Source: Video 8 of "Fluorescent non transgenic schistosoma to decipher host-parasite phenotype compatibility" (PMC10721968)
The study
The authors stain free-swimming larvae (miracidia) of the parasitic flatworm Schistosoma mansoni with vital dyes, let them infect the freshwater snail Biomphalaria glabrata, and test whether the dyes can be used to follow the parasite in its host. Inside the snail a miracidium can become a mother sporocyst.

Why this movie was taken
It is a live view of a snail 3 days after exposure to miracidia pre-labelled with CMFDA (CellTracker Green), a dye that becomes fluorescent and is trapped in cells with esterase activity. Neither parasite nor snail is transgenic. Green is the CMFDA channel; the first frame is a dark fluorescence view and the last looks like a white-light colour view. Single panel, printed label "3 days post-infestation" (not a running clock). One image every 0.7 s; no scale bar is given. The methods name a fluorescence stereomicroscope or inverted microscope for such observations; which was used here, the snail's body region and the exact dye dose are not stated for this movie.

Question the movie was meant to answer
What, if anything, of the dye can be seen in a living snail 3 days after exposure, and where?

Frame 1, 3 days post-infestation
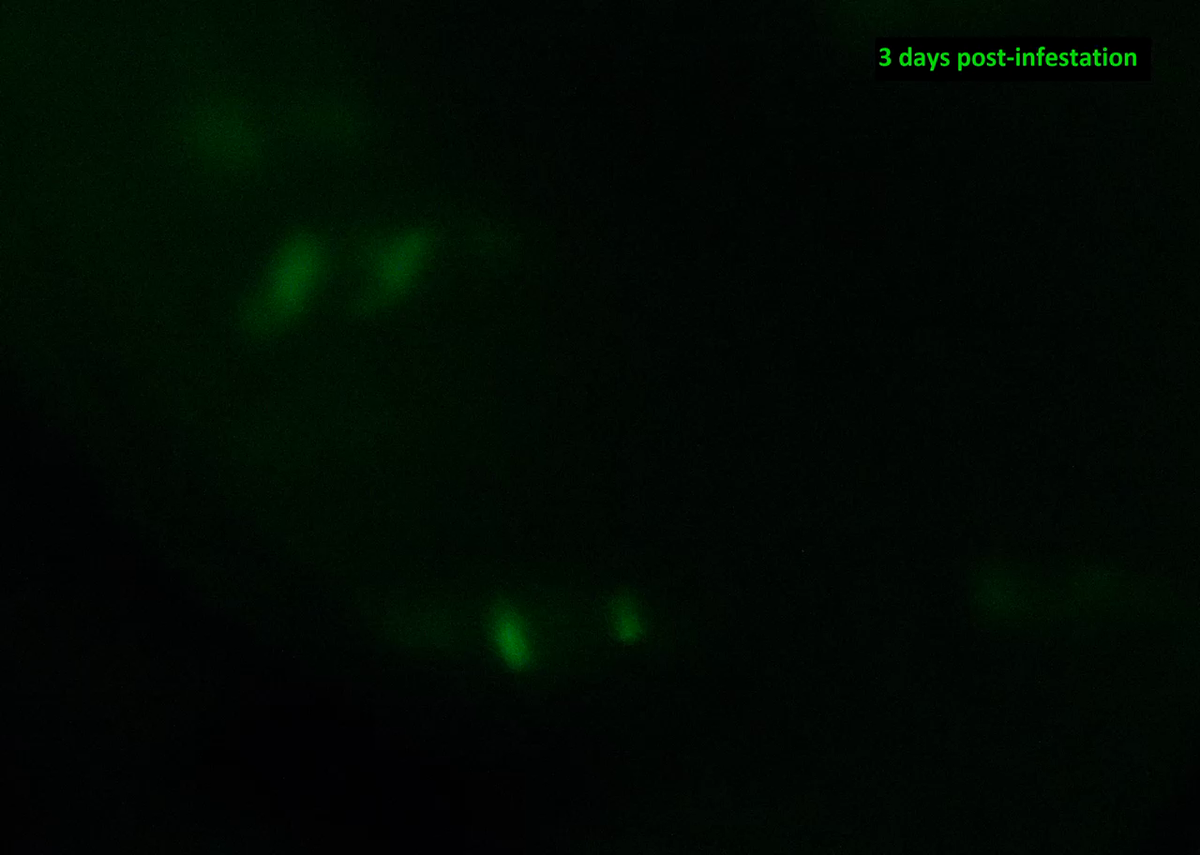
A miracidium of *Schistosoma mansoni* normally bores through the skin of *Biomphalaria glabrata*, sheds its ciliated plates, builds a syncytial tegument and becomes a mother sporocyst, whose germinal cells later produce daughter sporocysts. In a compatible snail it grows in the tissue; in an incompatible one, haemocytes can encapsulate and kill it, usually within the first days. CMFDA was loaded before infection: parasite esterases unmasked its fluorescence, and its chloromethyl group is known to bind thiols such as glutathione, holding the product inside cells. The movie asks whether that inherited label still reveals parasites through living host tissue, without transgenes.

Three days after exposure, CMFDA-channel signal persists in a few compact, elongated bodies against nearly dark snail tissue, with fainter, diffuse patches elsewhere. Localised signal fits retained dye in mother sporocysts, and the hazier patches are probably similar sources lying deeper, blurred by overlying tissue. The bodies recur in pairs at similar spacing, so a doubled image could inflate any parasite count. Snail autofluorescence, or dye taken up by haemocytes from damaged parasites, remains possible. Retained dye alone does not prove viability, and neither encapsulation nor the body region can be identified here.

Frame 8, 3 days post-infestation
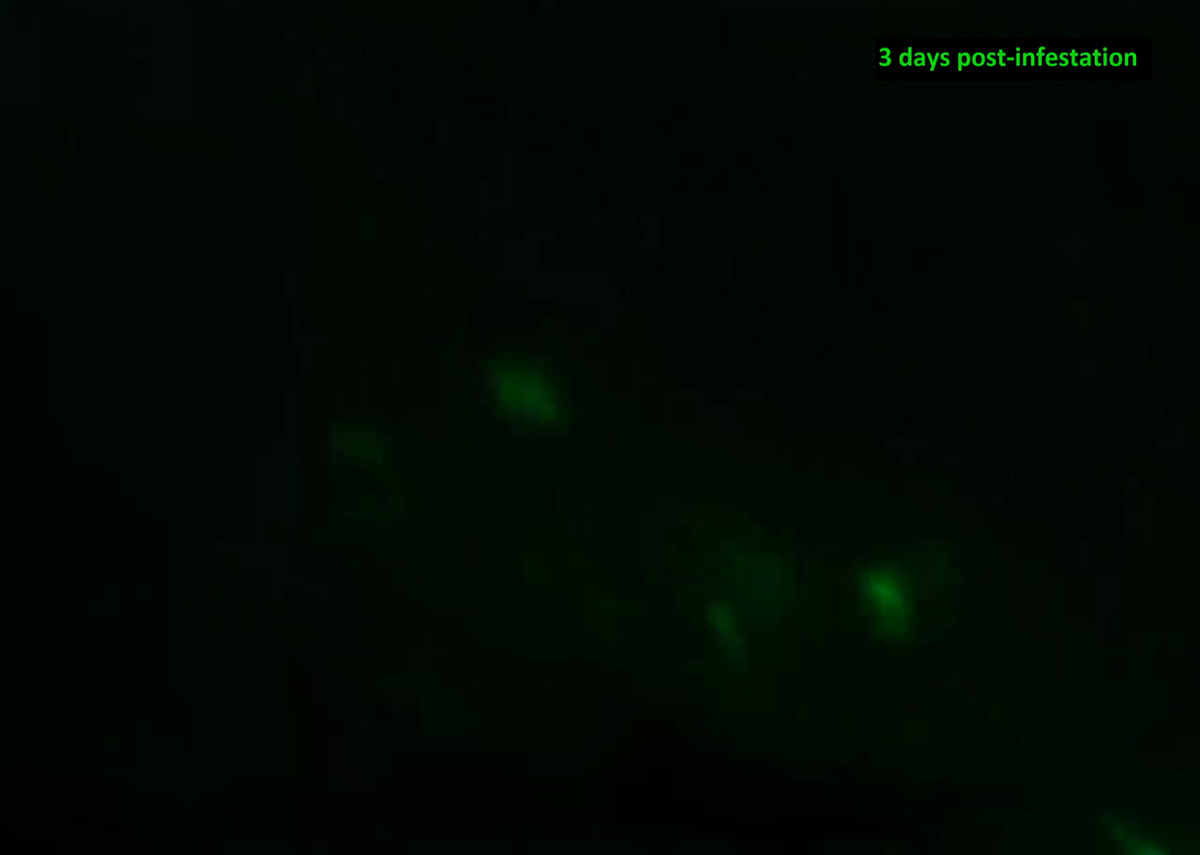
The snail's tissue is turning as it is displaced through the view, carrying its CMFDA-labelled bodies with it. Early on they smear into faint, parallel, similarly curved tracks, then become compact again as the motion slows. The line joining the two brightest bodies next swings through about 34 degrees in 2.8 s while their spacing stays within 2%, so they are probably lodged in the same piece of tissue, not crawling independently or drifting in haemolymph. A sliding stage would shift the view without turning it, which favours the snail bending or retracting its soft body by muscle contraction, although a turned dish would look the same.

Mother sporocysts could not grow or redistribute dye within these few seconds, so the dimming and brightening reflect movement and focus, not esterase activity or dye loss.

The two brightest bodies now each have a weaker partner at a similar offset, but that offset is wider than before. This strengthens the earlier suspicion that such pairs are doubled images of moving parasites, and some haze I attributed to depth is probably motion blur. The two bright bodies themselves, with their unchanging separation, are distinct. Viability and encapsulation remain unresolved.

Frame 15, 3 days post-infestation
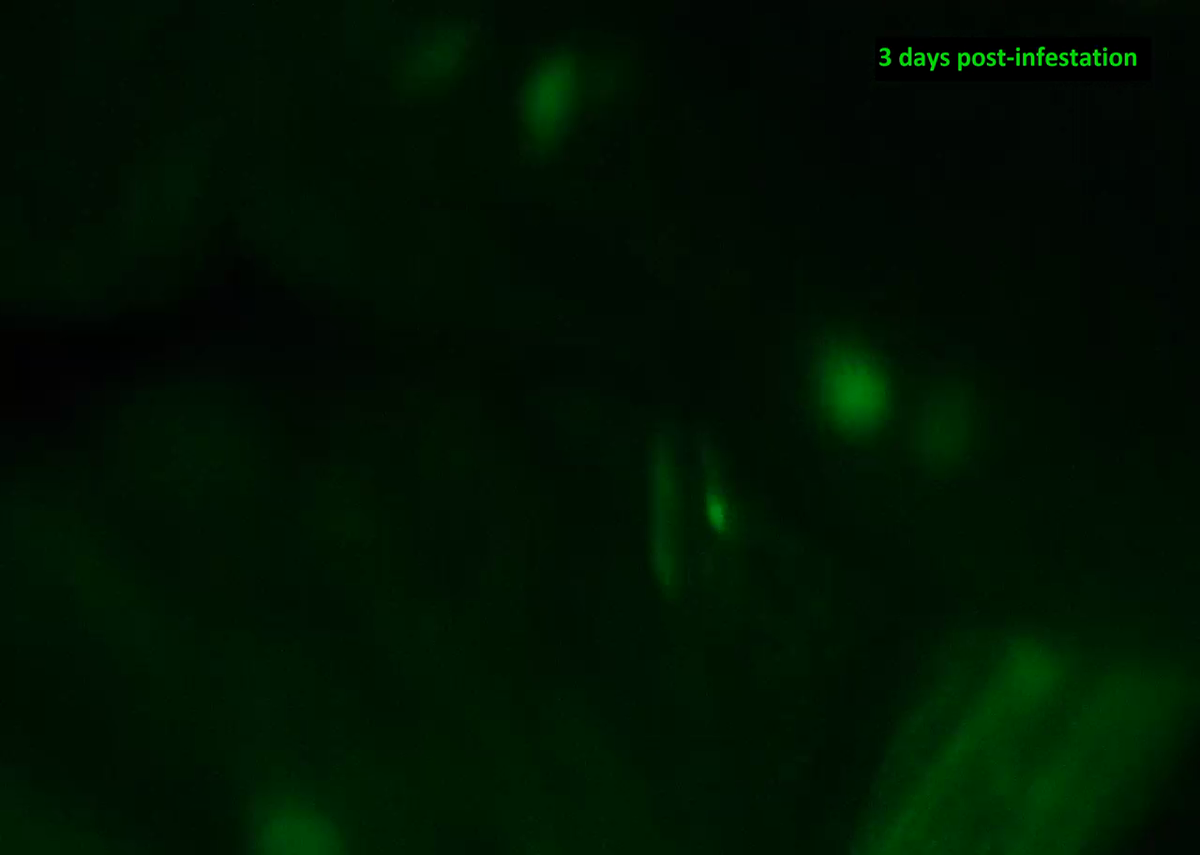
The snail keeps turning the tissue that holds the CMFDA-labelled bodies, then swings it back. The two brightest bodies tilt about 14 degrees further in the same sense. The view then jumps, and within about a second and a half what is probably one of them and a third neighbour have tilted back by about 24 degrees with almost the same spacing. A recentred stage could explain the jump, and a change of focus or light the sudden doubling of diffuse host glow, but neither would turn the line between two bodies.

More of the host body is now in view, its folds glowing faintly on either side of a dark crease. A broad, lengthwise-streaked band is probably host structure, perhaps muscle or a tissue margin, glowing by autofluorescence or scattered light. It is too extensive to be one sporocyst, which shows that green signal alone does not identify the parasite.

Several compact bodies change outline in step within a second, which points to tissue motion and focus rather than sporocysts contracting or losing dye. At the end, one bright body blurs into a round spot while a hazy neighbour resolves into slender, sharp profiles, so these sources probably lie at different depths, and depth as well as motion causes haze. Partners now sit on opposite sides of different bodies, so one uniform image doubling cannot explain every pair. Parasite number and viability remain uncertain.

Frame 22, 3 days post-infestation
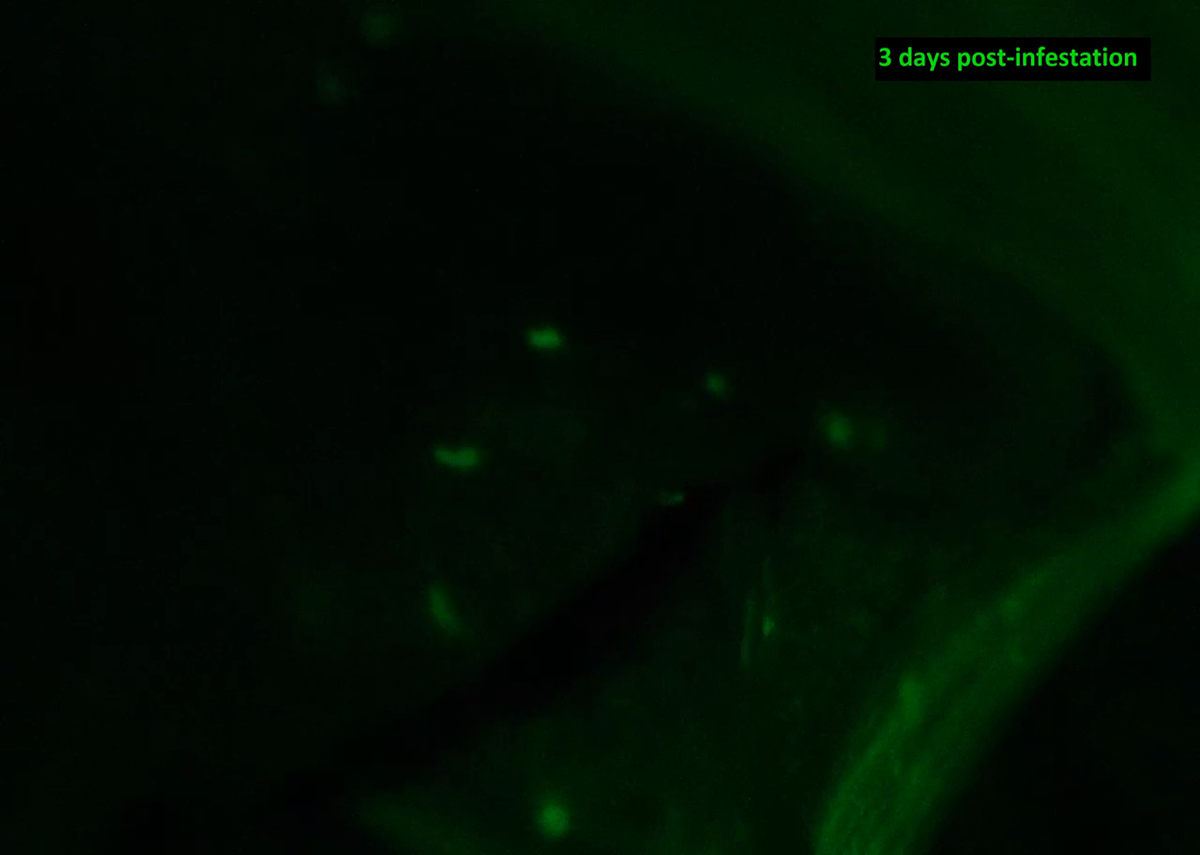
The snail's soft body is deforming: a dark crease opens between tissue folds, carrying the brightest compact body away from the slender paired profiles before the view widens. A moved stage would shift both together, so I now favour snail muscle contraction. Once the view has widened, the line joining two bodies on the fold tilts by about 21 degrees in 2 s, while the slender profiles and the lowest body keep nearly the same line, which parallax or a turned dish would not produce.

The wider view reveals several more CMFDA-labelled bodies scattered on both sides of the crease. Everything shrinks to about half because magnification has dropped. The two bodies on the fold then come about 40% closer while spacing across the crease stays steady, so their tissue is shortening or tilting out of view; the parasites need not be contracting. The bodies smear while the view slides and widens, with profiles on both sides of the crease trailing alike, so that smear says little about the host. If they are sporocysts, several miracidia probably entered separately and stayed near their entry sites, as mother sporocysts commonly do.

The streaked host band now follows a tissue edge against a dark exterior, favouring a body margin, possibly muscular, over a parasite. Dye outside intact parasites, viability and encapsulation remain untested.

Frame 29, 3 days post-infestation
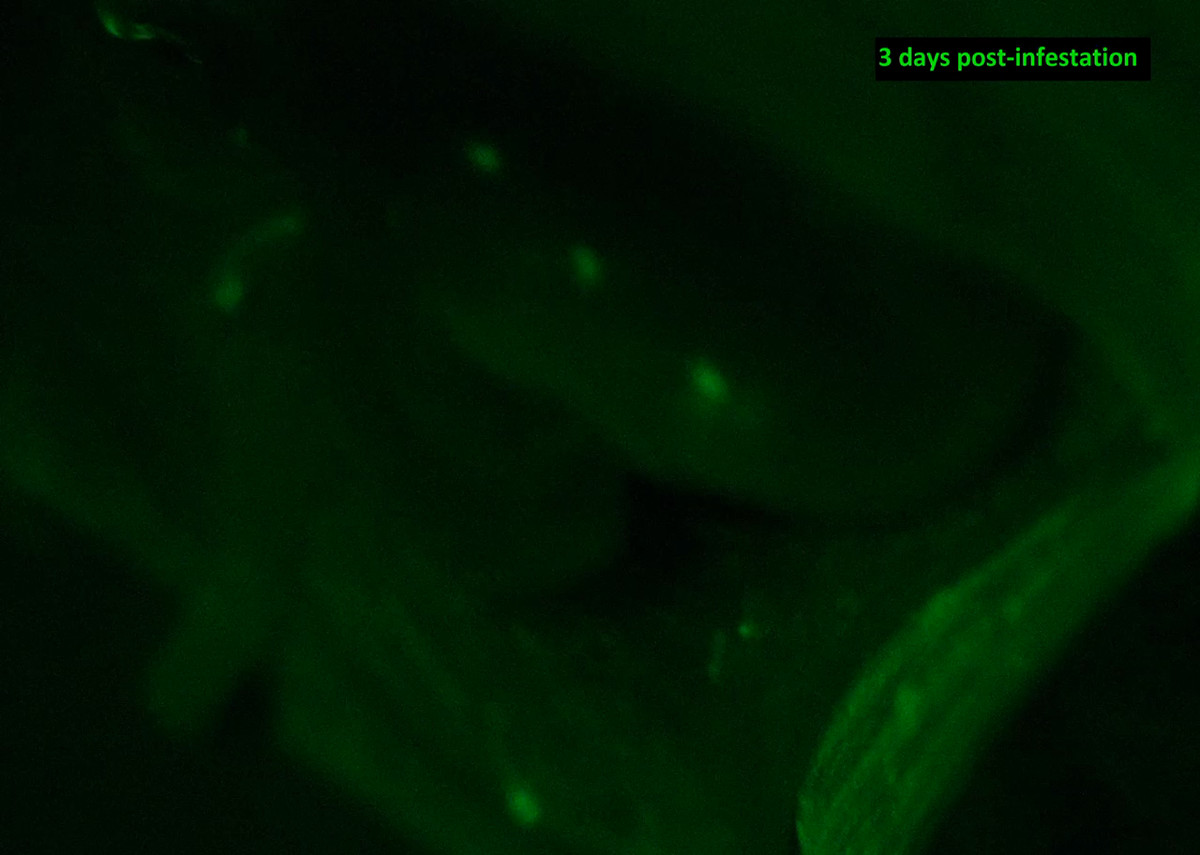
The snail is moving its soft body against itself. The fold holding most of the labelled bodies shifts slowly, then swings quickly into a rounded lobe with a new glowing edge. The streaked band barely moves and the slender paired profiles shift only slightly. A moved stage would carry everything together, so this firmly supports muscle contraction, probably reshaping the haemolymph-filled body as the snail turns or retracts.

Three compact CMFDA-labelled bodies keep their order as their row tilts back by about 25 degrees in under 3 s with its length unchanged, so they are probably embedded in the lobe's tissue. Other bodies disappear into the folds, and a small one beside the crease is seen for less than a second. The same swing uncovers a further round body near the outer margin, which stays put for about two seconds until a blurred, finger-like projection crosses over it. Folding, covering and focus explain these losses far better than dye loss.

The streaked band's near-stillness weakens my muscle reading; a shell lip or mantle edge is plausible. A newly exposed, sharp, twisted thread is unlike the compact bodies and could be mucus or surface material. Parasite viability remains untested.

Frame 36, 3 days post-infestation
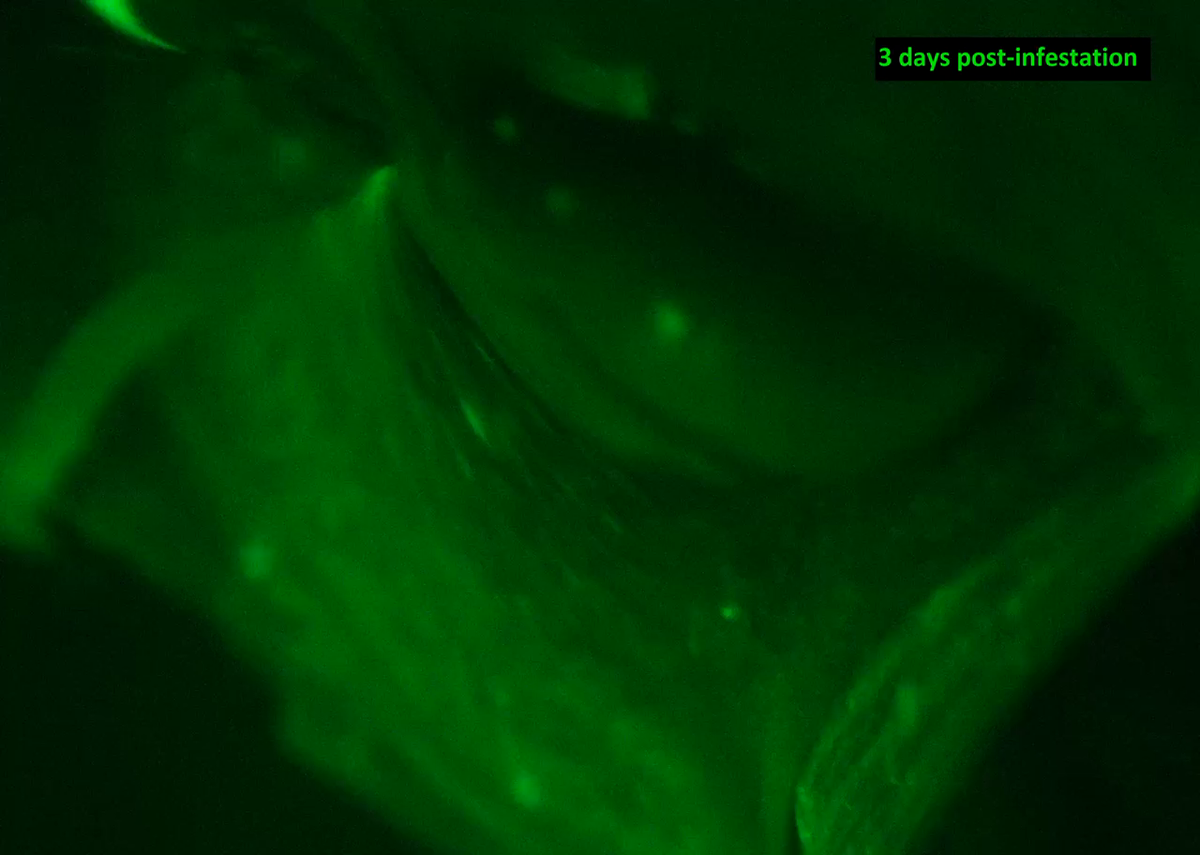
The snail is drawing one side of its soft body into a taut sheet. Its tissue gathers toward a newly raised peak, with fine folds running into it, while a finger-like projection at the margin swings outward. The projection could be a tentacle or a body-wall lobe. The lowest labelled body and the streaked band hardly move, so local muscle contraction remains the best explanation.

The outward swing uncovers the round CMFDA-channel body near the outer margin, back almost where it was before being hidden, and unfolding exposes a new spindle-shaped one beside the creases; both stay with the tissue. The row of three keeps its order, but the spacing between two of its members shrinks, as expected for passengers in a tissue that shortens or tilts.

Host tissue then brightens strongly within about two seconds, lowering the bodies' contrast. The sheet doubles in brightness while the streaked band gains only about a fifth and the lowest body's excess over its surroundings does not rise. Esterase unmasking or dye leakage could hardly spread so widely so fast, and a longer exposure would have raised everything by the same factor, so extra light from one side, perhaps white light, is likelier. The "thread" now looks like a smooth, bright edge, weakening my mucus reading.

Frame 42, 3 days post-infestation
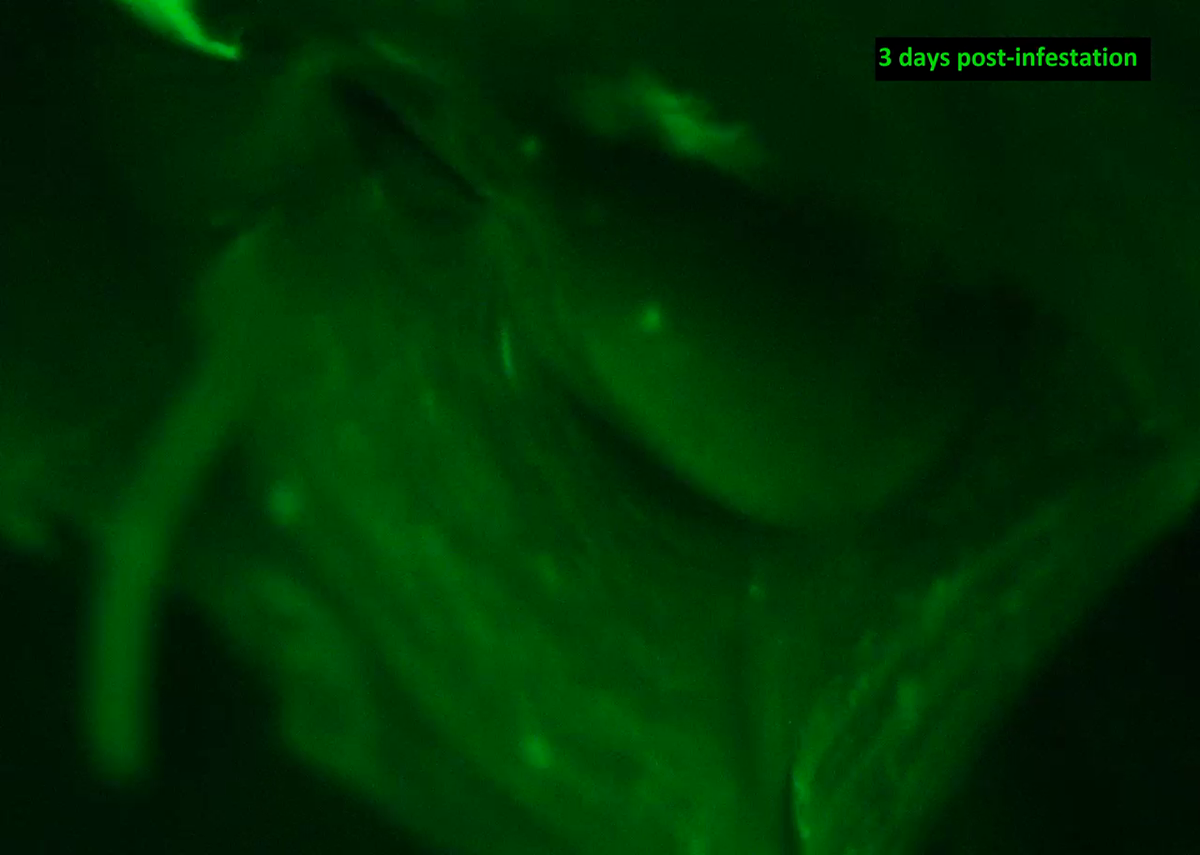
The snail is sweeping a tentacle and releasing its taut sheet of tissue. The projection left unresolved earlier swings inward across the sheet, back out, then settles as a long, slender filament over about four seconds. That shape and independent mobility strongly favour a tentacle over a body-wall lobe, and so place much of this view in or near the head-foot, where other workers have counted dye-labelled sporocysts four days after exposure (PMC6224180).

The CMFDA-labelled body near the margin disappears as the blurred tentacle passes over it, then returns within a second. Host tissue hid it; the dye was not lost. The tentacle's own diffuse glow is probably autofluorescence or scattered light, with no distinct compact body visible in it.

The raised peak splits and fades as a dark gap opens, so the muscles pulling there have probably relaxed. The spindle-shaped body turns with the neighbouring creases, consistent with being embedded. At the very end the sheet, the streaked band and the tissue beyond the lobe dim together by about 15% in one step, as a change of light would do, although the sheet stays much brighter than before its earlier brightening.

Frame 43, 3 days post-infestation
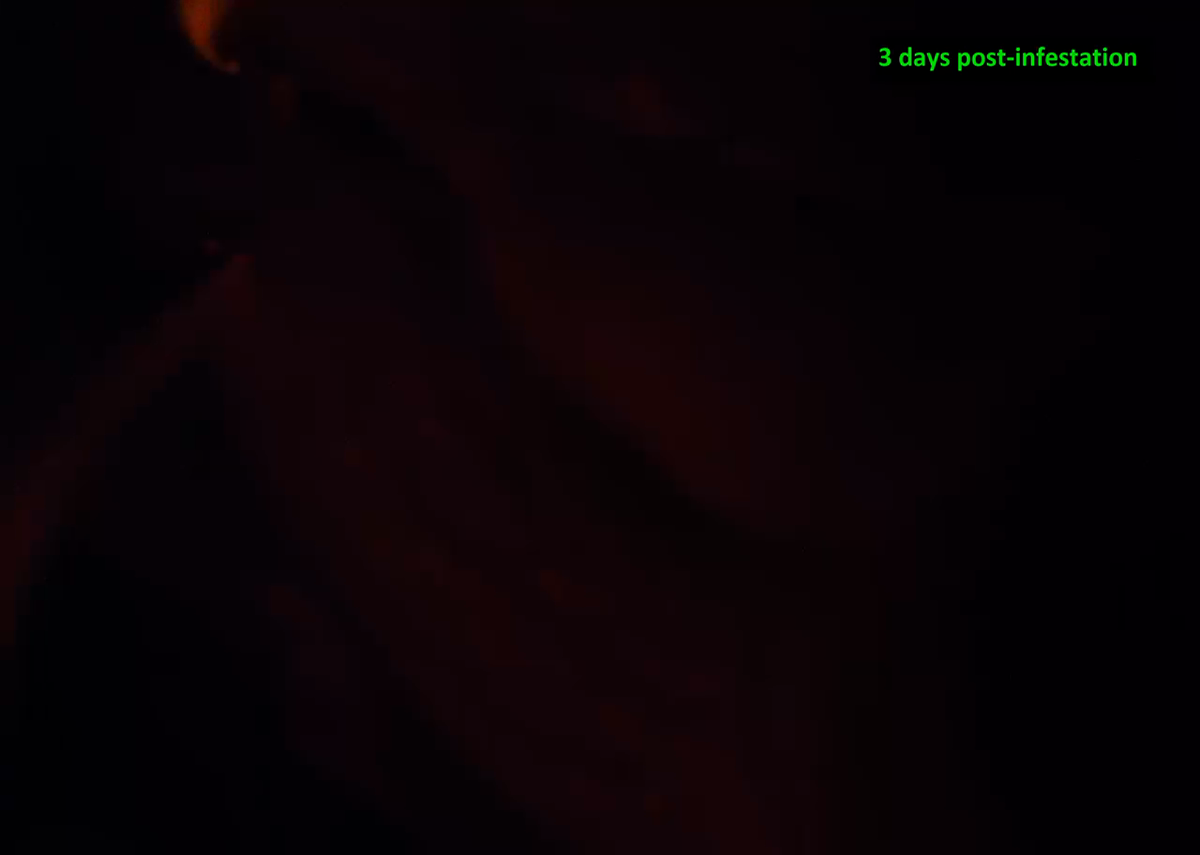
The snail keeps its body fold and long crease almost in place while its tentacle swings outward about a nearly fixed base, so muscle is bending the tentacle rather than displacing the whole head-foot.

The CMFDA-labelled bodies are no longer distinguishable, including those on the lobe and near the margin. Because host tissue darkens everywhere and its spectral appearance shifts at once, a change of filter or illumination explains this; the parasites need not have lost dye. Their disappearance fits a signal largely confined to the CMFDA channel, but this view is too dim to exclude autofluorescence.

The bright, curved edge beyond the tentacle base persists despite the switch, so it is probably autofluorescent or reflective host material, perhaps shell or mantle margin. If dim white light contributes, haemoglobin, known to be dissolved in *Biomphalaria* haemolymph, could help colour the tissue. Parasite viability remains untested.

